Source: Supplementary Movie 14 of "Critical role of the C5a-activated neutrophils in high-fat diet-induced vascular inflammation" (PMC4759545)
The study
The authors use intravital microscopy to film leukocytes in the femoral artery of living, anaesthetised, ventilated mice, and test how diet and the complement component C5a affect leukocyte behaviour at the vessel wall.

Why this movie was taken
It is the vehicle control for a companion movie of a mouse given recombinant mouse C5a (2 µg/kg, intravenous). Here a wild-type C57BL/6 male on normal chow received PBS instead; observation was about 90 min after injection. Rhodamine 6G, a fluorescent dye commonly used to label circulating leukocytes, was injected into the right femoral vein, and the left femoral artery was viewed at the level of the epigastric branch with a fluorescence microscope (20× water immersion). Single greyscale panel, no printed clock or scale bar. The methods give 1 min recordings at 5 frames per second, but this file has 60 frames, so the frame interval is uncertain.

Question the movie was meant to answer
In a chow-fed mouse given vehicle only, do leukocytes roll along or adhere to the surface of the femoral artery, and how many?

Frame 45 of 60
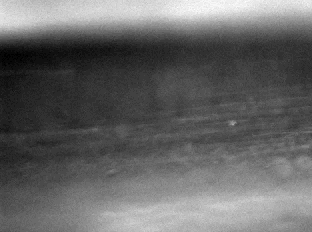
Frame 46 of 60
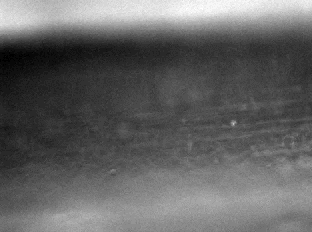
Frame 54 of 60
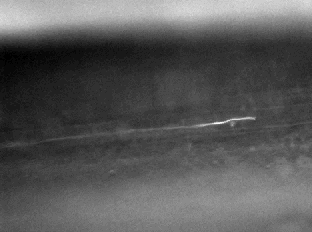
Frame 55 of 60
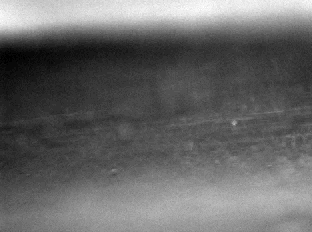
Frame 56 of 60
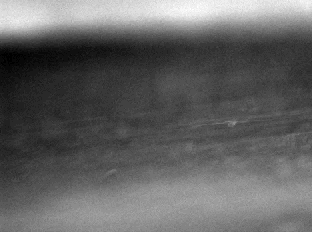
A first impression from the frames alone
A brief stop, possibly a hop, in an unstimulated artery. Seen: a streak ends just upstream at frame 48, two lobes about three cell widths apart lie beside the patch at frame 49, and my notes record one body at the downstream lobe at frame 50 and none at frame 51. Inference: one cell may have stopped, jumped and held again, or two may have stopped and one left first. Selectin tethers are a known way to produce such short stops. A near-standstill between heartbeats is the main rival, but other bodies do not visibly pause in the same way. This would be transient capture without sustained rolling or lasting arrest.

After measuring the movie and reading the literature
A brief stop and hop on artery wall
Once in this 60-frame film of an untreated mouse's femoral artery, a dye-labelled body held the wall for under a frame, appeared 14 pixels downstream, held again and left, which looks like ordinary jerky rolling, though heartbeat-timed slow flow was not excluded.

What cannot be tested here: there is no adhesion blockade, cell-specific label, cardiac record or faster film, so mechanism and cell type are open. The claim rests on one event.

That event is real. In this vehicle-treated mouse a faint streak appears to end near (144,137) in frame 48, two lobes lie at (135,138) and (121.5,139) in frame 49, one body remains downstream in frame 50, and none in frame 51. Fluxes of 5332, 2778 and 3233 in frames 49-50 stand far above null discs of 11 +/- 429; the frame 48 arrival, 690, does not. The attached cell is a single dot in frame 49, so wall shake did not make the pair. After removing tissue motion, the downstream body stays in place to about 1.5 px over two frames.

One body or two? Light bridges the lobes, which favours one body moving between holds, but two bodies are not excluded. Reading light as time, an inference, each hold lasted about two thirds to three quarters of a frame.

Adhesion or slack flow? One slow body in frames 53-54 passes the attached cell without a blob-like stop, in nearly contiguous exposures. Against adhesion as the sole cause: the holds are similar in length, a streak in frame 51 is brightest within about 3 px of the first site, and independent flow during the hold was not shown. A synchrony test in the C5a and high-fat movies found no locking (p=0.82 and 0.13) but had no positive control. I put brief intermittent contact at about 60% and pulsatile standstill at about 20%.

The motif is seen by eye in 3 of 5 other movies: one body in movie 8, a chow control, and several in the C5a and high-fat movies. In the movie 8 body, 3 of 5 transitions start where the last frame ended. I identified none in movies 6 and 15, checked coarsely. Automatic counts do not separate conditions.

The source plots vehicle recruitment at 2.80 +/- 1.16 per 10^4 um2 in Fig. 3c, although its legend says none was detected. The group's earlier adhesion criterion is 3 s. Jumps on tether breakage are established in vitro, typically about 2 um; this jump may be about 10 um, so a single tether break fits poorly.

Conclusion: a genuine, probably ordinary catch, hop and release, seen once. Selectin dependence, leukocyte identity and heartbeat timing are untested.

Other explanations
1. Pulsatile near-standstill with little or no adhesion: about 20%. For: similar hold lengths, roughly one hop per frame in the movie 8 body, the frame 51 brightening at the same place. Against: second site fixed to 1.5 px; the frames 53-54 body does not stop (1 body). Synchrony test on double-lobed bodies: no frame-locking (C5a p=0.82, 37 objects; high fat p=0.13, 75 objects), but it had no positive control, so it does not exclude this.
2. Two bodies, one leaving first: about 12%. For: two separate lobes. Against: bridging light, and frame 49 light that one body could supply. Not excluded.
3. Platelet or small aggregate rather than leukocyte (overlaps with the readings above): about 20%. Rhodamine 6G also labels platelets (established knowledge). Widths of 3.7-5.5 px overlap the attached cell (3.6-5.1) and the medians in C5a (5.6) and high fat (4.9) movies, so size does not decide.
4. Wall shake, compression or splice: under 3%.
5. Light scattered by the round patch: under 3%. Patch contrast rose only 1.8-2.2 sd, possibly contaminated by the body.

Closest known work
Nearest opened: PMC4928115 (passages read): mouse neutrophils rolling on P-selectin in a flow chamber jump forward when a tether breaks. Same: hold then sudden jump. Differs: in vitro, tethers seen directly. What is left as new is one such-looking event in a vehicle-treated artery, mechanism untested.
PMC8230032 (review, passages read): transient bonds, tethers about 20 um, jump about 2 um per tether break. The jump here would be about 10 um if Fig. 3c's bar gives 0.72 um/px (assumes an uncropped panel), so it exceeds one typical micro-jump and counts against a single tether break; release and recapture is an inference.
PMC3098847 (same group's femoral artery method, passages read): adherent means not moving for 3 s; this event is shorter on the 5 frames/s reading.
PMC4759545 (source): counts interactions, plots a non-zero vehicle value, describes no hops.
PMC4474963: search abstract only.

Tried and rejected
Rejected: tissue motion as the cause of two lobes; duplicate or spliced frames. Not adopted: the frame 51 streak as the same body leaving (it spans the lane upstream and downstream, so probably another body); patch brightening as a sign of contact (about 2 sd). Inconclusive: double-lobe synchrony as a cardiac test (no positive control; a check gave no output, replaced by); averaged-streak search for independent flow during the hold. Automatic compact-blob counts mix in tissue texture and streaks and were not used as rates. Searches for cardiac-phase-resolved rolling in arteries returned nothing relevant, which is not proof of absence.

